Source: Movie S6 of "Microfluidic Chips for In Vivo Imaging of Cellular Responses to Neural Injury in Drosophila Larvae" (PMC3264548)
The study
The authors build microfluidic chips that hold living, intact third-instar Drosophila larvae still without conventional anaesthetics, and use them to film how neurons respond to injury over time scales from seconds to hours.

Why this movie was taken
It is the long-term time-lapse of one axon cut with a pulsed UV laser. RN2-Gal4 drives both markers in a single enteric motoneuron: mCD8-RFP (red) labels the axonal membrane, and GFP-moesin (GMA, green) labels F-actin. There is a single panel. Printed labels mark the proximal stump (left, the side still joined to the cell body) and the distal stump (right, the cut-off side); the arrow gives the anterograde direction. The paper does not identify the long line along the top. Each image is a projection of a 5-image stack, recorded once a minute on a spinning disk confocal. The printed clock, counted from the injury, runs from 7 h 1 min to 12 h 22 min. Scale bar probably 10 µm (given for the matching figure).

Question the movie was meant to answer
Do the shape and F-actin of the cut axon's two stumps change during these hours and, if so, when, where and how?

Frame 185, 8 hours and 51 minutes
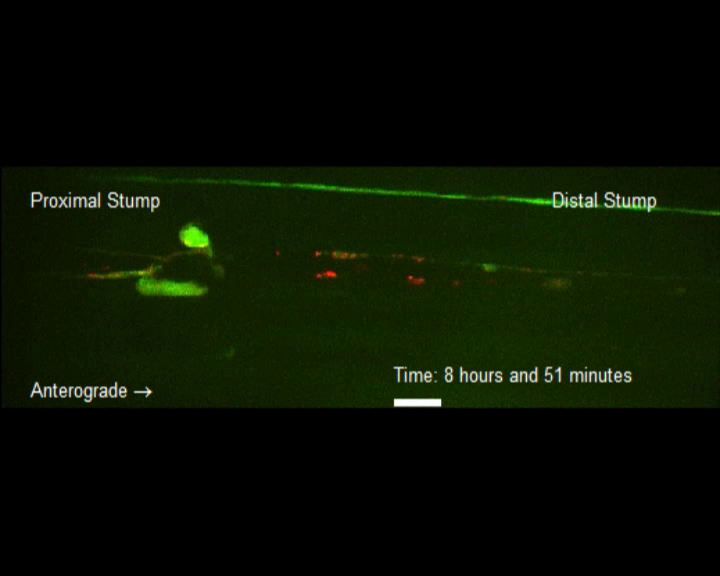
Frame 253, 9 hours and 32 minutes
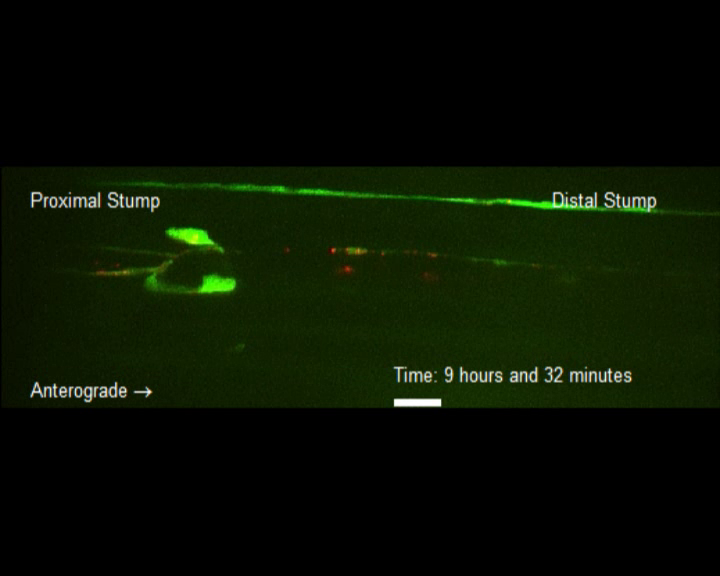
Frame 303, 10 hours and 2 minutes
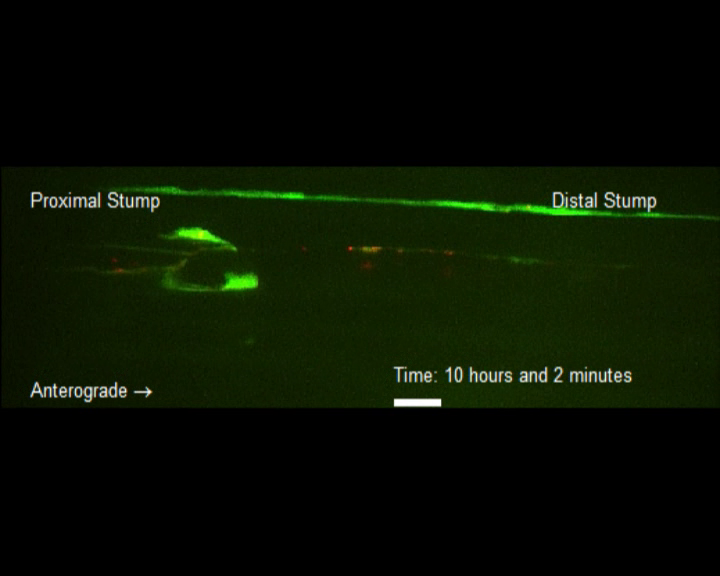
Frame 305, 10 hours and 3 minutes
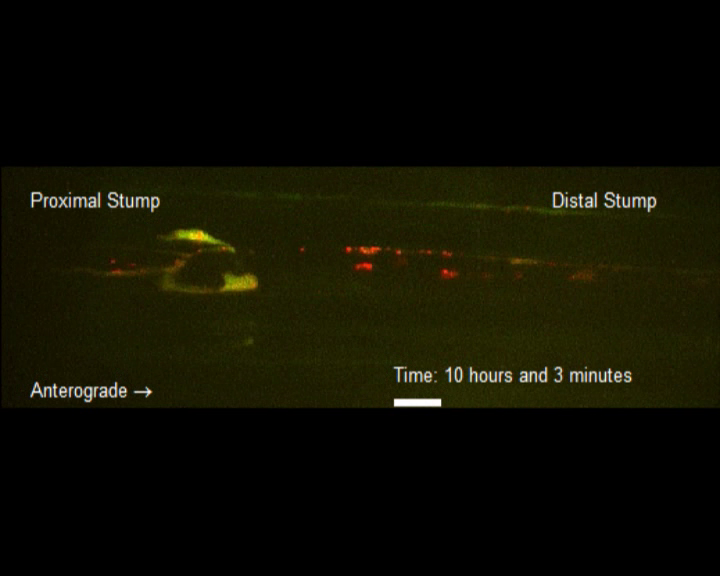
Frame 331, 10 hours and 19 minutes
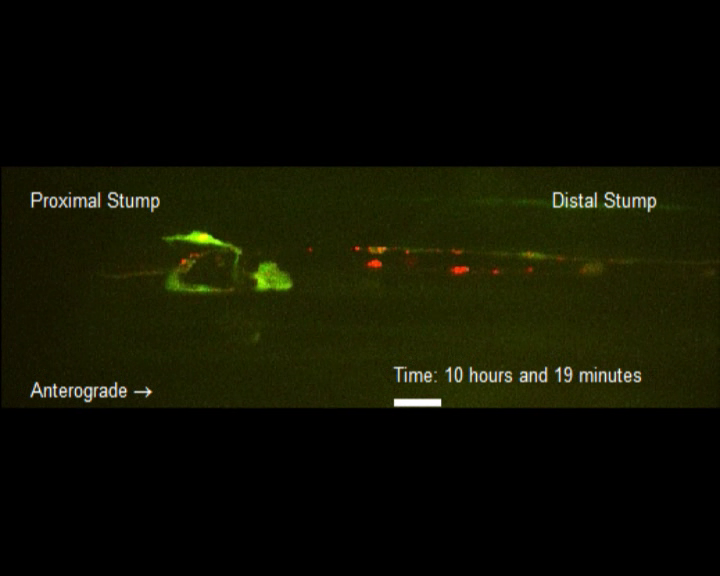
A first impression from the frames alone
The outgrowth advances as a compact bulb that leaves an emptied, two-edged shaft. Seen: GFP-moesin-rich material leaves the middle of the outgrowth and collects in a blunt bulb by 9 h 0 min. The thin shaft behind shows two bright edges with a dim core at about 9 h 0-9 min and again near 9 h 52 min. The bulb's rear moves forward too, and between 10 h 13 min and 10 h 19 min the whole bulb moves about 5 µm. Established: a regenerating growth cone usually spreads with filopodia, whereas retraction bulbs are blunt and seldom advance. Inference: rear contraction and cytoplasmic flow inside a cortical tube may drive advance without a spread front. Filopodia below resolution cannot be excluded.

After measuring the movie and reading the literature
Cut axon's blunt actin bulb creeps, then jumps
In one outgrowth of one cut fly-larva axon, the actin-labelled middle thinned within a few minutes as label gathered mostly in a blunt tip, which crept forward about 4 micrometres in just over an hour, jumped about 5 micrometres in a few minutes while losing its visible stalk, and whose main body then made no clear further advance.

This is one outgrowth of one cut motor axon: one emptying, one jump. The other ending of the same stump did not do it, and no other movie of the paper can test it. What drives the movement was not tested.

The lower ending had built a thick, actin-rich outgrowth. The first reader said that it empties its middle, gathers into a blunt bulb and advances. The core is real, with three corrections.

Near 8 h 55 min, signal in the middle fell by more than half within a few minutes while the front gained about as much and the base a little. Width nearly halved and the total barely changed. Brightness was not perfectly stable: the gains exceed the loss somewhat. An imaging jump several minutes earlier was not the cause.

First correction: most of the march before 10 h 3 min is drift. Relative to debris in the distal stump, between frames 191 and 303 the front gains about 3.6 um and the rear about 4.9 um. The bulb creeps and shortens.

Second: the two-edged shaft is weak. Two lines are visible, but the mean dip is 1-6% in 5 of 14 frames, and the repeat near 9 h 52 min failed. A synthetic control shows that a 20% dip would have been found and a 10% dip mostly missed. A tube, a sheet or two strands all fit, and GFP-moesin cannot show cytoplasm leaving.

Third: the jump is more than sliding. Around 10 h 13-19 min the bulb moves 4-5 um against four references, changing shape as a lobe and a toe appear in front, and the visible shaft behind it vanishes. A fine thread is seen again later. For about 40 minutes its rear does not advance, though an upper flap spreads forward slightly; then it splits and fades. No thin protrusions ahead were found, but a control shows that dim ones would be missed.

The safest reading is a compact, blunt sprout tip that condenses, moves in one burst on a thin neck, and falls apart. Rear contraction is possible but untested, and lobes at the front argue against a purely rear-driven bulb. A nearly shed fragment is a serious rival.

The paper shows the bulb in Figure 4A and the parting in Figure S5A, and plots both as area change without describing them. Bulk forward movement of fly motor growth cones is known, as are actin masses that travel without net growth. What remains new is this single injured, in vivo case.

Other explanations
(a) First reader's rear contraction and cytoplasmic flow in a cortical tube: fits the compaction and the rear catching the front; tube barely resolved, force untested. About 15%.
(b) Shed or nearly shed fragment, later moved or taken apart, perhaps by a phagocyte: for, visible gap after frame 325, fading and splitting; against, a thin thread seen later and active shape change. No second cell is labelled, so not excluded. About 20%.
(c) Growth cone pulled by filopodia too dim to see: dim spikes are missed by the detector, and one projected stack a minute cannot exclude them. Overlaps the best explanation.
(d) The two edges are two strands, or rims of a flattened sheet: not distinguishable from a tube at a 1-6% dip.
(e) Drift or focus artefact: explains about two thirds of the raw movement before 10:03 and some base blurring, but not the redistribution or the jump. About 5% as a full explanation.
(f) Pulling by the thread from the upper ending: it meets the bulb's rear at frames 321-327, but the bulb moves away from it; unlikely.

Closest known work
Nearest: PMC3823856 (passages opened): uninjured Drosophila aCC motor growth cones in embryos advance by bulk forward translocation at about 20 um/h. Same: motor axon, in vivo, mass moving forward. Differs: another motoneuron type (here an enteric motoneuron), embryo, no injury, mitochondria as marker, faster than the slow phase here (about 3 um/h).
PMC5741660 (passages opened): actin waves, growth-cone-like actin masses moving anterogradely at 2-3 um/min, shaped by myosin IIB, without net elongation; cultured, uninjured, with filopodia and lamellipodia.
PMC11524947 (passages opened): theory joining axon outgrowth to amoeboid crawling by bulk flow; no injured axon.
PMC5561650 (passages opened): regrowth of Drosophila sensory axons; no such bulb in the passages found.
PMC3264548 (source; passages and Figures 4, S3, S5 opened): same data, shows and plots the change without describing it.
Left as new: in one injured axon in vivo, actin label condenses within minutes into a blunt tip whose rear advances, followed by one jump with loss of the visible neck. Ten searches; absence of a match is weak evidence.

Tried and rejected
Failed runs: memory, script errors; a check printed the tracking and then stopped on an error. Emptying caused by the frame 182-184 imaging jump: rejected, the body stays full for several minutes after it. Bulb share of total rising 0.56 to about 0.69 after 9:10: not counted as transfer, since the bulb total stays flat, it is partly clipped and the base dims and blurs. Red/green ratio: bulb and shaft alike at first; later the bulb is lower (0.27 against about 0.37 near frames 295-303), which neither shows nor excludes another cell. Landmark tracking after about frame 440 jumps and is not used. My first draft called the aCC neuron the same class as this one; Figure S3 corrects that. It also said the bulb stopped; the leading flap did move on a little.

